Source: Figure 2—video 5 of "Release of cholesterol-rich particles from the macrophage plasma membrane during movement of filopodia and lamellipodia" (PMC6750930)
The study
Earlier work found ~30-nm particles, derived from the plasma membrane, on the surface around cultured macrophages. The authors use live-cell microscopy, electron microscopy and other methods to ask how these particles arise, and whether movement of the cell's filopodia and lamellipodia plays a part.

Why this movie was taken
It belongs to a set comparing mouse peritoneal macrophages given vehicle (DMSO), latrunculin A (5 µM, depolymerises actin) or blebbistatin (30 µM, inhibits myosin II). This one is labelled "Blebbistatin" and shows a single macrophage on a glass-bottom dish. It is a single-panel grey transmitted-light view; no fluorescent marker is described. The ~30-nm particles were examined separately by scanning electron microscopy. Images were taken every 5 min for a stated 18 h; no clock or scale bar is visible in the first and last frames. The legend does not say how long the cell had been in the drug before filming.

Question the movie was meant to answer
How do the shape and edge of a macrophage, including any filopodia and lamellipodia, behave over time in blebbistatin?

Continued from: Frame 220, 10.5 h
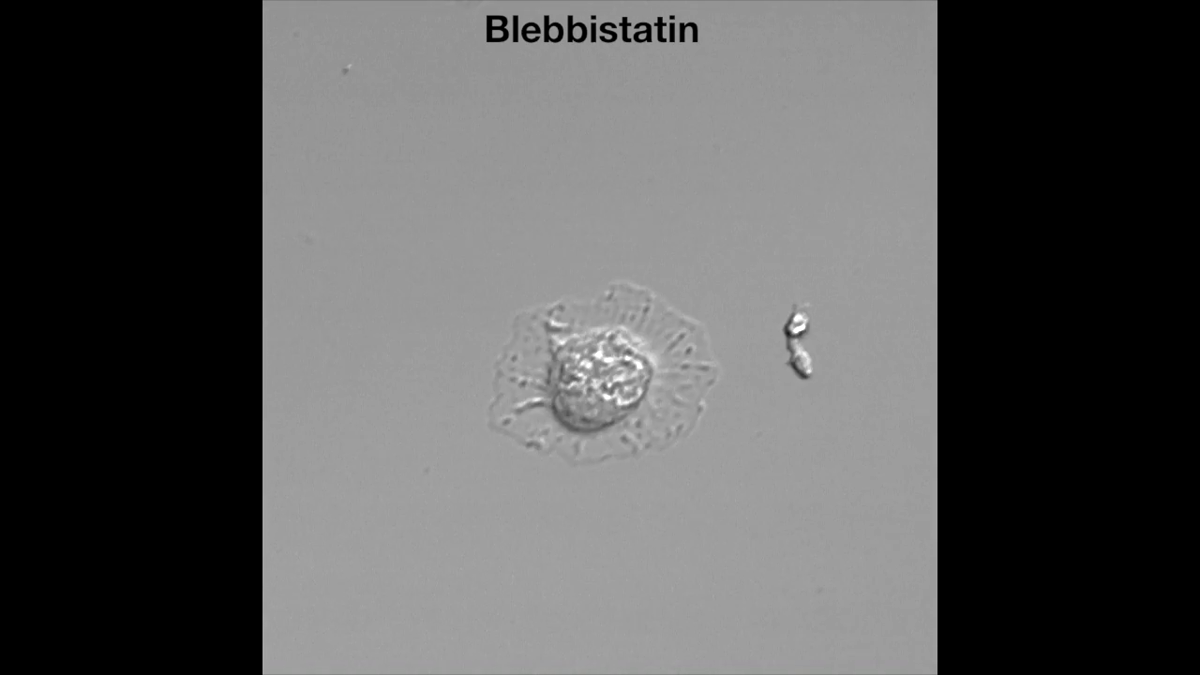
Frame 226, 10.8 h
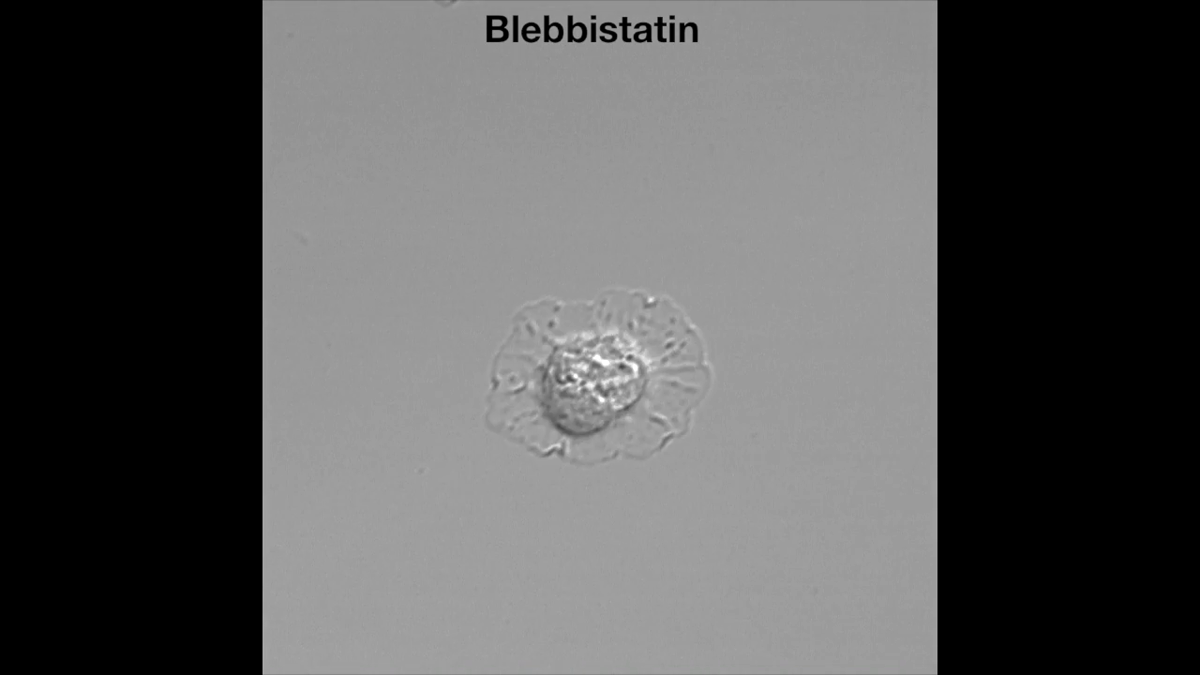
The macrophage is smoothing its ragged skirt into broad, rounded lobes without gaining much area, so branched-actin assembly is probably still refilling its edge along most of the perimeter. On the vesicle-rich side, the margin first breaks into small, squared ruffles with a looped fold at 10.7 h. By 10.8 h these have largely merged into smooth arcs, and the loop is gone with no vesicle seen moving inward from it.

The thick fold running outward from the body near the probable nucleus breaks into short marks and then mostly flattens. New folds sit at notches between the lower lobes, again consistent with membrane buckling where lobes meet. A ring-like fold in the opposite flank could be a macropinocytic cup.

A few ridges on the vesicle-rich side keep roughly the same place throughout, so actin bundles or persistent adhesions there are more plausible than for the quickly vanishing folds. None extends as a filopodium. The body's small shift largely matches the specks, and the nearby pair of objects has left, supporting drift.

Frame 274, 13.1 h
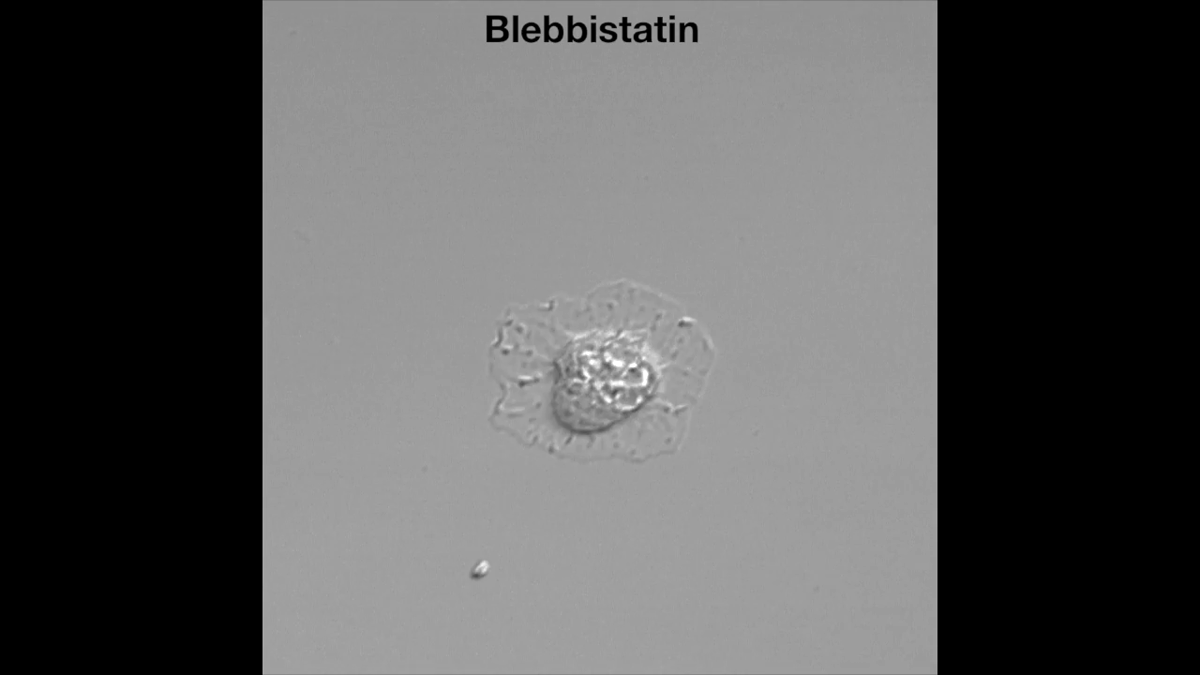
The macrophage gains only a few per cent in area, most of it by 11.5 h, and then holds steady, so protrusion and withdrawal remain balanced while lobes turn over. The flank beside the probable nucleus breaks into pointed, folded lobes between 11.5 and 11.8 h, then rounds out into an even arc by 12.3 h. A blunt, ruffled lobe advances beside the vesicle-rich side at 12.7 h and blends into a broad arc by 13.1 h, as notches and folds gather on the opposite flank. Local actin assembly probably drives these changes. A tiny hooked projection at 12.3 h is gone by 12.7 h, more like a ruffle than a lasting filopodium.

The ridges on the vesicle-rich side come and go rather than disappearing: they thin out near 12.3 h, fan out strongly again at 12.4 h and are sparse by 13.1 h. Repeated buckling or bundle assembly in that sector fits this better than permanent cables. Looped folds recur on the opposite flank at 11.6 and 12.0 h, then vanish; macropinocytic cups remain possible, but no uptake can be followed.

Rounded compartments in the body now look larger, perhaps through vesicle fusion or swelling, though focus could contribute.

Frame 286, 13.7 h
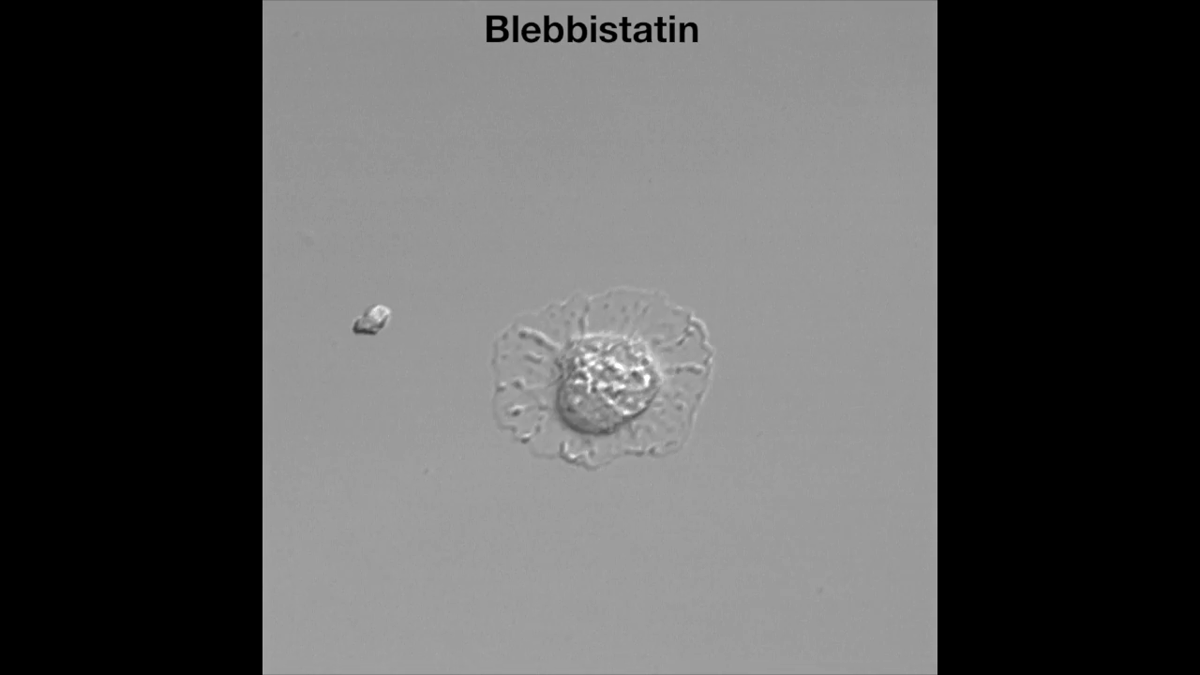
The macrophage closes the notched flank beside its body into a smooth arc without enlarging its spread area. Folded notches at 13.1 h persist partly at 13.3 h, then fill by 13.4 h, probably through local branched-actin assembly. As that edge smooths, two radial folds stand out in the lamella behind it, perhaps because excess membrane has shifted inward and buckled.

One fold breaks into spots by 13.6 h. The other is already present at 13.3 h, reaches a corner of the margin at 13.6 h and stops short of it at 13.7 h, having lasted at least 25 minutes. Actin or adhesions may stabilise it, but it does not project as a filopodium. The opposite shoulder carries a thick marginal ruffle at 13.3 and 13.4 h, loses most of it by 13.6 h and has a curled ruffle again at 13.7 h, so that site switches off and on within two images.

The large rounded compartments of 13.1 h are less distinct, which weakens my suggestion of lasting vesicle fusion or swelling; focus or rearrangement may explain both views. The probable nuclear domain is smoother again, and the body stays put.

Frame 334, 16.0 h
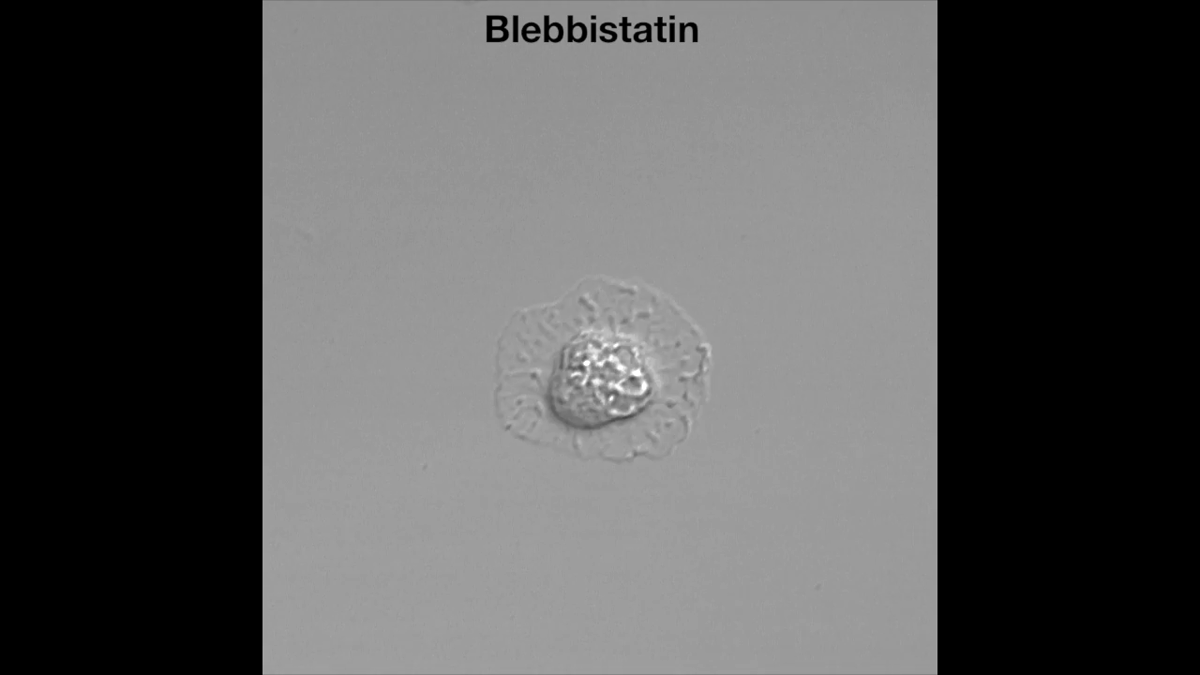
The macrophage remains spread without a front, its area nearly constant, while its upper margin rounds into a smooth dome with little net advance. Local actin assembly probably still renews the edge this late in the movie.

The long radial fold beside the body still spans much of the lamella at 13.8 h, shortens by 14.0 h and is reduced to spots by 14.1 h, so even this longer-lived fold was temporary. Stacked ruffles at the upper shoulder at 14.4 h soon flatten. At 14.6 h a folded patch appears at the margin beyond the probable nucleus, with one thin spike reaching outward by about a twentieth of the cell's width; the spike is gone in the next image. It could be a brief filopodium or a bit of debris. The flank beside the probable nucleus is crumpled from 14.8 to 15.6 h, then smooths by 16.0 h. A line crossing the lamella there at 15.6 h partly remains, ending within the cell rather than as a filopodium.

A large rounded compartment now persists at the body's vesicle-rich edge from 14.8 h onward. This revives the possibility of vesicle swelling or fusion, though no macropinosome can be traced to it. Granules again cover much of the probable nuclear domain, through rearrangement or focus. Long filopodia and retraction fibres remain absent.

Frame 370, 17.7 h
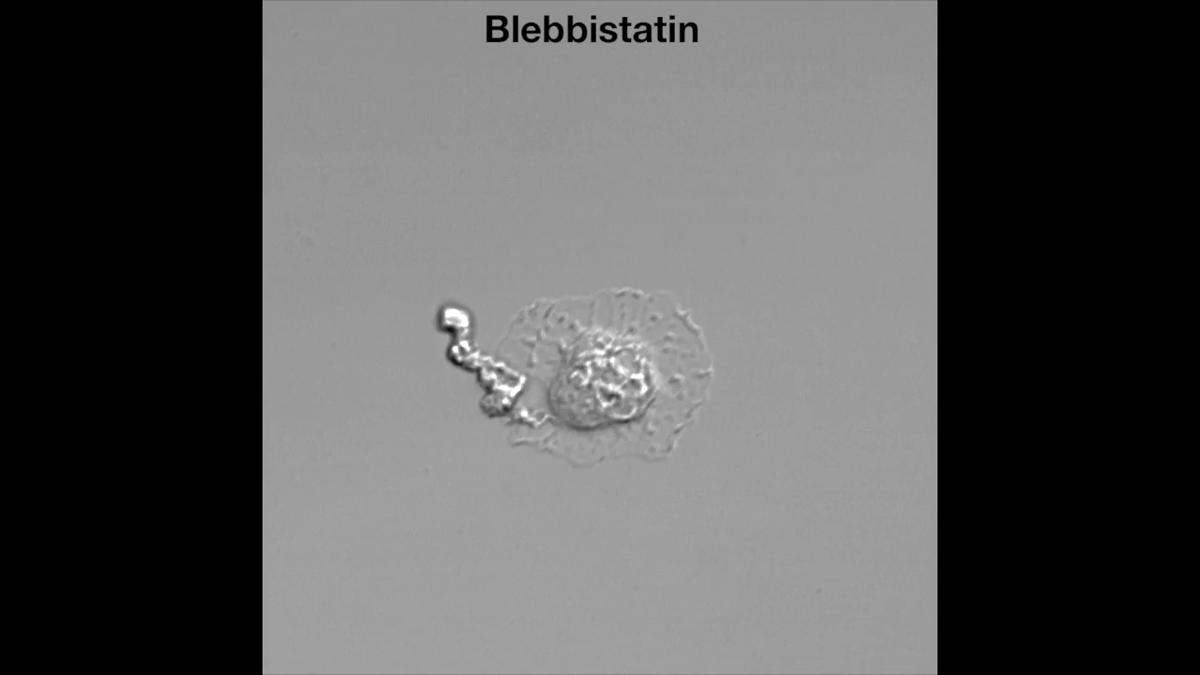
The macrophage keeps its broad spread and stationary body while its ruffles change sites, and by 17.7 h it has met a large clump of material beside the probable nucleus. The upper dome of 16.0 h has withdrawn slightly and flattened. At 16.4 h a hooked fold curves out from the body into the vesicle-rich lamella and is gone in the next image. A radial fold stands at one shoulder from 16.4 to 16.9 h and breaks into spots by 17.0 h; a thick, sinuous ruffle then rises there at 17.1 h and is gone by 17.3 h, before a new fold outlines the opposite shoulder at 17.4 h. Local actin assembly therefore probably still drives the edge near the end of filming.

The clump was absent in the preceding image, so it probably drifted in as debris or cell remnants rather than being shed. It overlaps the lamella, and its thin end reaches the body. The margin there is partly hidden and jagged, so the lamella may have folded or pulled back on contact; neither adhesion nor phagocytosis is established.

The large rounded compartment remains recognisable through 17.4 h but is less distinct now, through rearrangement or focus. Long filopodia and retraction fibres remain absent.

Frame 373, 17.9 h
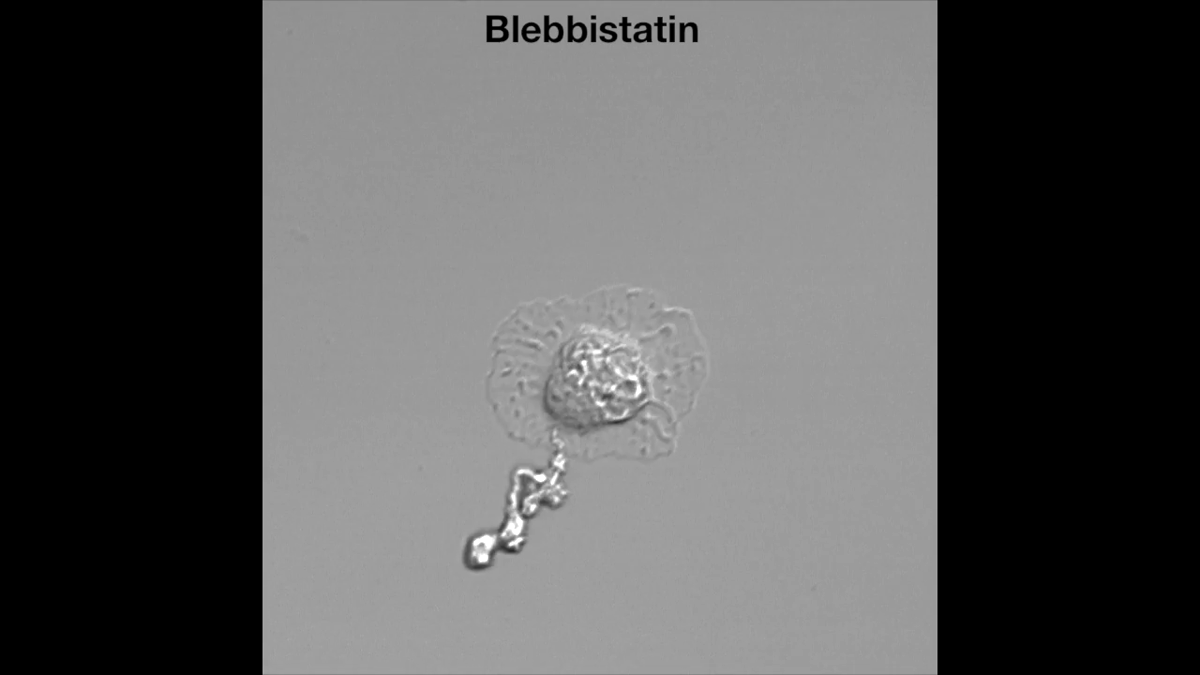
The macrophage now appears to hold the clump by one end. The clump's free end has swung from beside the probable nucleus to below the cell, while its thin inner end stays near the same lower part of the body. This pivot makes adhesion more likely than at 17.7 h, although the thin end could simply have caught on the cell. No cup surrounds the clump, so phagocytosis is still not shown.

The flank uncovered by this swing has a broad, smooth margin reaching slightly farther out. Any folding or withdrawal on contact was therefore brief, and local actin assembly probably refilled the edge. A new sinuous fold runs from the body to a notch between lobes on the opposite lower flank, again consistent with membrane buckling at a seam. The large rounded compartment is distinct again, so it had not been lost.

Near the end of filming, the macrophage still ruffles and remodels its lamella in blebbistatin, without a stable front, long filopodia or trailing retraction fibres.

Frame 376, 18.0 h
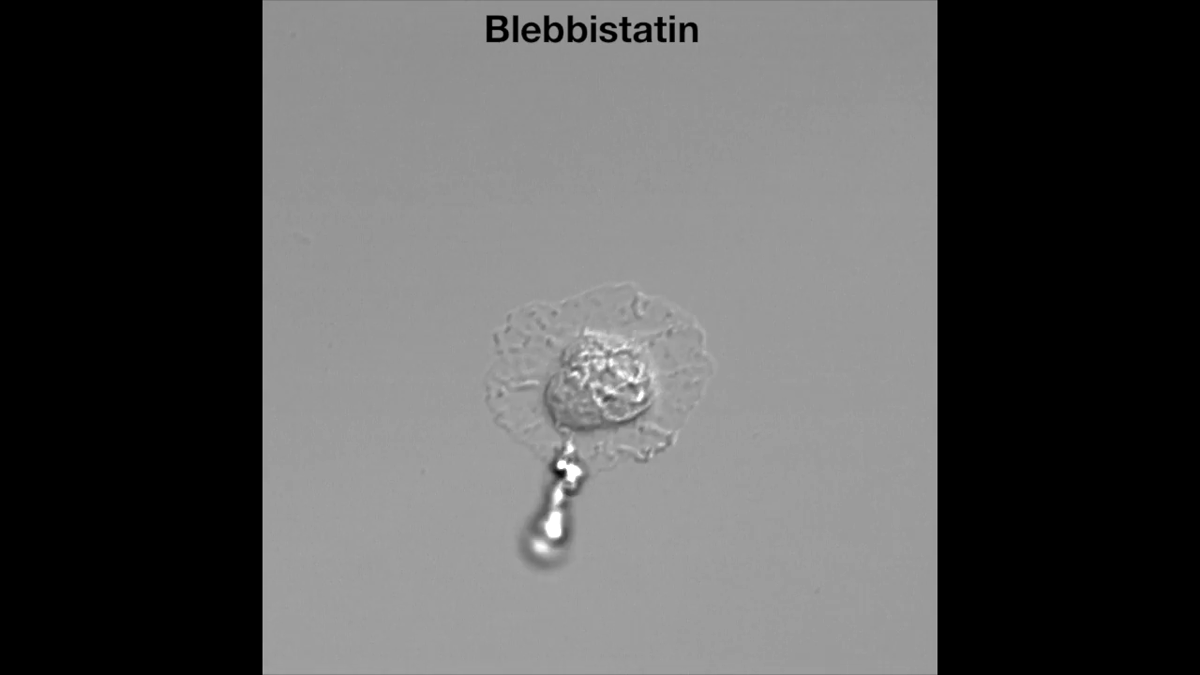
The macrophage keeps the clump tethered at one end while the rest swings free in the medium. The inner end stays at the same lower part of the body, but the kinked chain now looks shorter and straighter and its far end is out of focus, so it has probably tilted off the glass. This strengthens the case for attachment, by adhesion or snagging. The apparent shortening need not mean that the cell is pulling, and no phagocytic cup is evident.

The margin is still remodelling. The sinuous seam fold has gone, and thick ruffles crumple the nearby lower edge, while the upper edge pushes out slightly into a blunt peak. Several ridges on the opposite flank have given way to spots and one longer radial fold. The large compartment is indistinct again, through rearrangement or focus.

At the end of filming, the macrophage still ruffles around a stationary body in blebbistatin, without a lasting front, long filopodia or retraction fibres.

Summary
A macrophage spreads by assembling branched actin behind its membrane, while adhesion, membrane tension and myosin II restrain or withdraw the edge. With myosin II targeted by blebbistatin, this cell kept remodelling its edge but did not travel. It began with a scalloped lamella around nearly all of its body, covered about a third more area by 4.0 h and about half more by 11.5 h, then held steady. Gains were not all kept: several per cent won between 6.2 and 6.8 h was lost by 7.6 h. Lobes, notches and ruffles replaced one another, often from one image to the next, such as the squared lobe at 8.2 h and the pointed lobe at 10.0 h. The edge moved about 30% less per image late in the movie than in the first 4 h. Local actin assembly probably drove these cycles. Most folds were brief; the clearest lasted about three-quarters of an hour. A drifting body touched the margin at 0.7 h and left; a clump arrived by 17.7 h and was still held by one end at 18.0 h.

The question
The movie answers this for one cell. In blebbistatin it keeps a broad, all-round lamella with active ruffles but no lasting front, and its body stays nearly fixed. Long filopodia and trailing retraction fibres are not evident; one short spike appears at 14.6 h. In the paper's two DMSO movies, elongated cells extend and withdraw long processes, some travel, and fine trailing fibres can be seen, so this kind of view can show them. The other blebbistatin movie shows two stationary cells whose joined lamella also widens by nearly half; latrunculin A cells stay round with almost no lamella. The set therefore suggests that blebbistatin suppresses large projections and travel while local ruffling persists. Few cells, no pre-drug frames and an unknown degree of inhibition limit this. The file holds 126 different images: one per 8.6 min over 18 h, but only about 10.4 h at 5-min spacing, so times and rates are uncertain and faster events are missed. The ~30-nm particles cannot be seen.

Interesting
1. Internal asymmetry persists without migration. The shoulder beside the vesicles ruffles repeatedly (8.2, 9.0, 13.7 h) and moves slightly more than average, but other flanks come close. Vesicle delivery or Rac signalling could favour it; the link is weak. Map edge speed against labelled centrosome, vesicles and active Rac, then disrupt microtubules.

2. Folds often lie between lobes or run radially, and recur in the same sectors (10.8, 12.4 h). Excess membrane may buckle there, or actin bundles may stiffen it. In REF52 fibroblasts, higher blebbistatin doses turn attached lamellipodia into ruffles (PMC3396643), so weak adhesion is another possibility. Image membrane, F-actin and adhesions together, and alter membrane tension osmotically.

3. The cell retains a clump by one end (17.7–18.0 h) without a visible cup, but did not keep the body that touched it at 0.7 h. Receptor binding or simple snagging could explain this; attachment is likely, its nature unknown. Film longer, and present opsonised or inert particles in DMSO and blebbistatin with labelled actin.

